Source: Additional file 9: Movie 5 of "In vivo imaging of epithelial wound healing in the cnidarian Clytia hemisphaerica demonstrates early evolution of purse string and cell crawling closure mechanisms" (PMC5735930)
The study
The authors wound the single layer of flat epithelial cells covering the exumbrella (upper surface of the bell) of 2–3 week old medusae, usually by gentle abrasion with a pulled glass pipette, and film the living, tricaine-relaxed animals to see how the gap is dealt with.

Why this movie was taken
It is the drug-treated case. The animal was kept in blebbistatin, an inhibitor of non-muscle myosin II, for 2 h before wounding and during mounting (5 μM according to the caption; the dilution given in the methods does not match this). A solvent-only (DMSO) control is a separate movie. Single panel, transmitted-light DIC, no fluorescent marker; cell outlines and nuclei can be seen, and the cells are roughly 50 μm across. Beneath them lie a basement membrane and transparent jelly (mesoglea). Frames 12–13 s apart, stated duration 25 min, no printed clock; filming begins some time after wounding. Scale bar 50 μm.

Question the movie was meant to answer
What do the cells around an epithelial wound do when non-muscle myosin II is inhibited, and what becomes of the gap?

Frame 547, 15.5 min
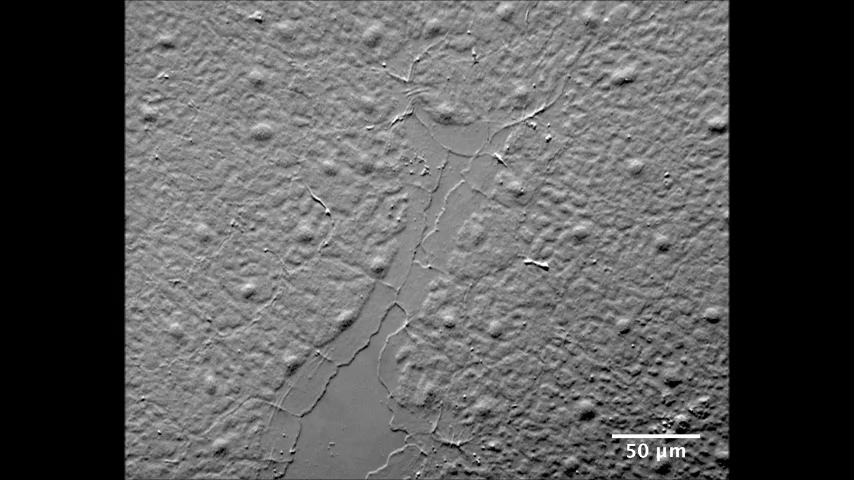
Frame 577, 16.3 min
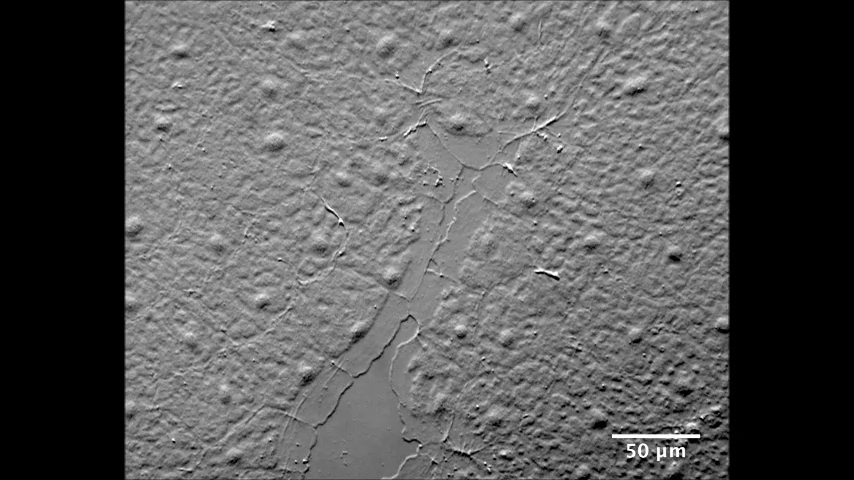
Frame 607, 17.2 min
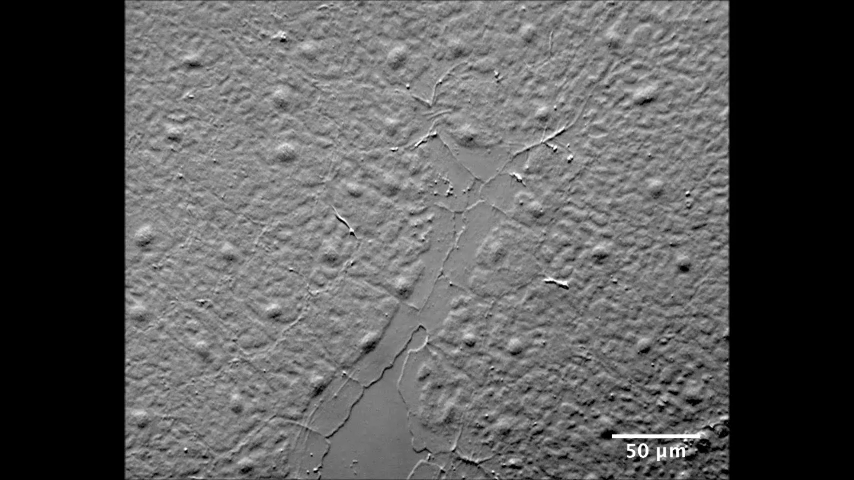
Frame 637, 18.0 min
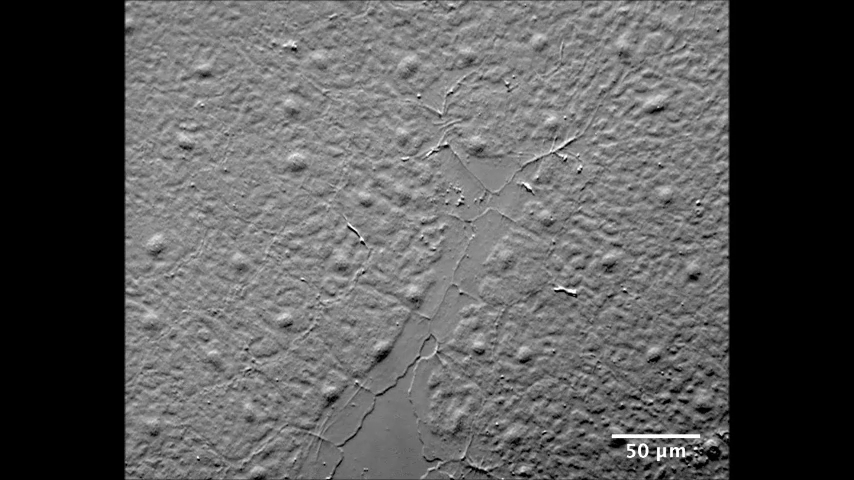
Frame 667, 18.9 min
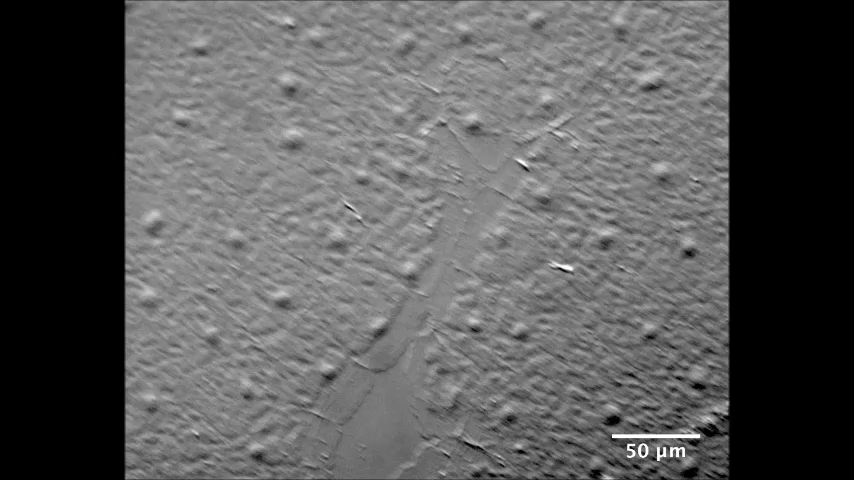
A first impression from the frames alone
Free margins stall even though bare matrix still lies in front of them. Frames: the rate at which facing nuclei approach falls after the upper fronts meet, and late in the movie the lower gap barely changes while its margins are still free. Simple contact inhibition at touching edges cannot directly stop margins that touch nothing. Inference: the upper contacts may pin the connected sheets like a hinge, rear cells may run out of slack, or the drugged, mounted animal may be losing motility with time. If pinning is responsible, the first contact regulates movement many tens of micrometres away.

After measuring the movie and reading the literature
Drugged jellyfish wound stalls with gap open
In one jellyfish wound treated with a myosin-blocking drug, the two cell sheets kept approaching for a few minutes after they first touched, then slowed almost to a stop, leaving part of the gap open with edges that touched nothing; why they stopped is not known.

What cannot be settled comes first. This is one wound, there is no second blebbistatin movie, and no drugged wound of the same age with unjoined edges. Whether contact causes the stall is therefore untested.

The stall itself is real. As the myosin-inhibited sheets close, facing cells approach steadily and then decelerate: the mean of 30 overlapping cross-gap pairs falls from -1.36 um/min in frames 505-553 to -0.12 in 829-883. On the one reliably measured line across the open gap, the margins came from 33.2 to 26.7 um apart between frames 493 and 673, but only to 25.0 um by frame 853. A second line, read by eye, agrees. Specimen drift does not affect these distances. The lower gap enters the field properly only at frame 493, and the part still visible late lies about 20-40 um from the zip point, so more distant margins are unknown. The stated 25 min does not fit 148 frames at 12-13 s.

First touching did not brake the sheets. On two of two timed lines, approach continued unchanged after contact and slowed about 2.5 and 4.8 min later. Five of five upper pairs changed rate at frame 619, and four of four pairs nearer the free gap later, at 673-763. This suggests that slowing spreads from the joined region, but several results weaken that reading: within the lower four the order is reversed, the free line's break coincides with a blur and stage reposition, the lower zone began faster, and top-corner contacts from the first frame had no such effect. General loss of motility in drug and anaesthetic fits nearly as well. Exhausted slack is less likely, though one pair stretched by about 3 um.

In untreated Movie 2, cells across the open centre (C-D) kept converging at 2.7 to 3.4 um/min for about 7 min with side seams formed. Other pairs there moved more slowly and less evenly (A-D 0.5 to 1.3), and B-F, across a side arm, hardly moved before about frame 481. Contact was thus not sufficient to stop this open centre when myosin works; contraction may itself drive it, so this does not identify the brake under the drug. The DMSO wound and Movie 1 agree by eye only.

The paper already says that this wound never heals, and Fig. 6 shows the open gap. The nearest later paper says collective migration ceases once lamellipodia meet. What remains new is modest: the kinetics, and edges stopping over substrate that still looks exposed.

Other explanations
1) General loss of motility with time in drug, anaesthetic and mounting. For: all 30 pairs end near zero, rear features slow, drug exposure exceeds 2 h. Against: onsets spread over about 5 min. Not excluded; about 35%.
2) Rear sheet runs out of slack. It predicts stretching before the stall. L1-Lc grows about 3 um from about 13 min (partly for it); L1-Lb and R1-Rdeb shorten and then stay flat, R1-R3 is constant (against). Lb lies partly sideways, so this is a weak test. About 12%.
3) Local damage to the basement membrane under the open gap. No tear seen in DIC; not excluded. About 5%.
4) Contact inhibition acting only at touching edges. Cannot act on free margins, and touching sheets went on approaching. About 5%.
5) Artefact of drift, blur or stage move. Relative distances exclude drift; the upper break precedes the blur; the timing of L3-Rc alone could be affected. About 3%.

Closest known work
PMC5735930 (opened): the same movie; already reports that healing ceases and the wound never heals. Left as new: the kinetics, the delay after contact, and that edges still facing bare substrate stop.
PMC13329811 (opened in part; same species, Mol Biol Cell 2026), nearest independent paper: collective migration ceases once lamellipodia meet; blebbistatin wounds extend lamellipodia but do not heal; mechanical signalling from row to row is proposed for starting migration. The passages read do not describe arrest of edges facing exposed basement membrane.
PMC10620158 (opened by term search only, no match): ATP in Clytia wound closure.
PMC7008250 (not opened, listing): mouse neural tube zippering by anchorage at the fusion point.

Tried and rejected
Automatic gap traces at +10 and +20 px (lost the right margin). Smooth-area segmentation: works on the Movie 2 gap (2,128 to 557 um2, frames 325 to 541), unreliable in the DMSO movie, and not applied to the main movie because the gap drifts out of the field. Automatic specks after frame 505 (2 or none), replaced by one tracked feature. Movie 2 tracks before frame 349 (failed at a stage jump). A strict top-to-bottom wave: withdrawn, because L3-Rc breaks before L2-Rc. Not run: confidence intervals on break points, and break time against position for all 30 pairs.

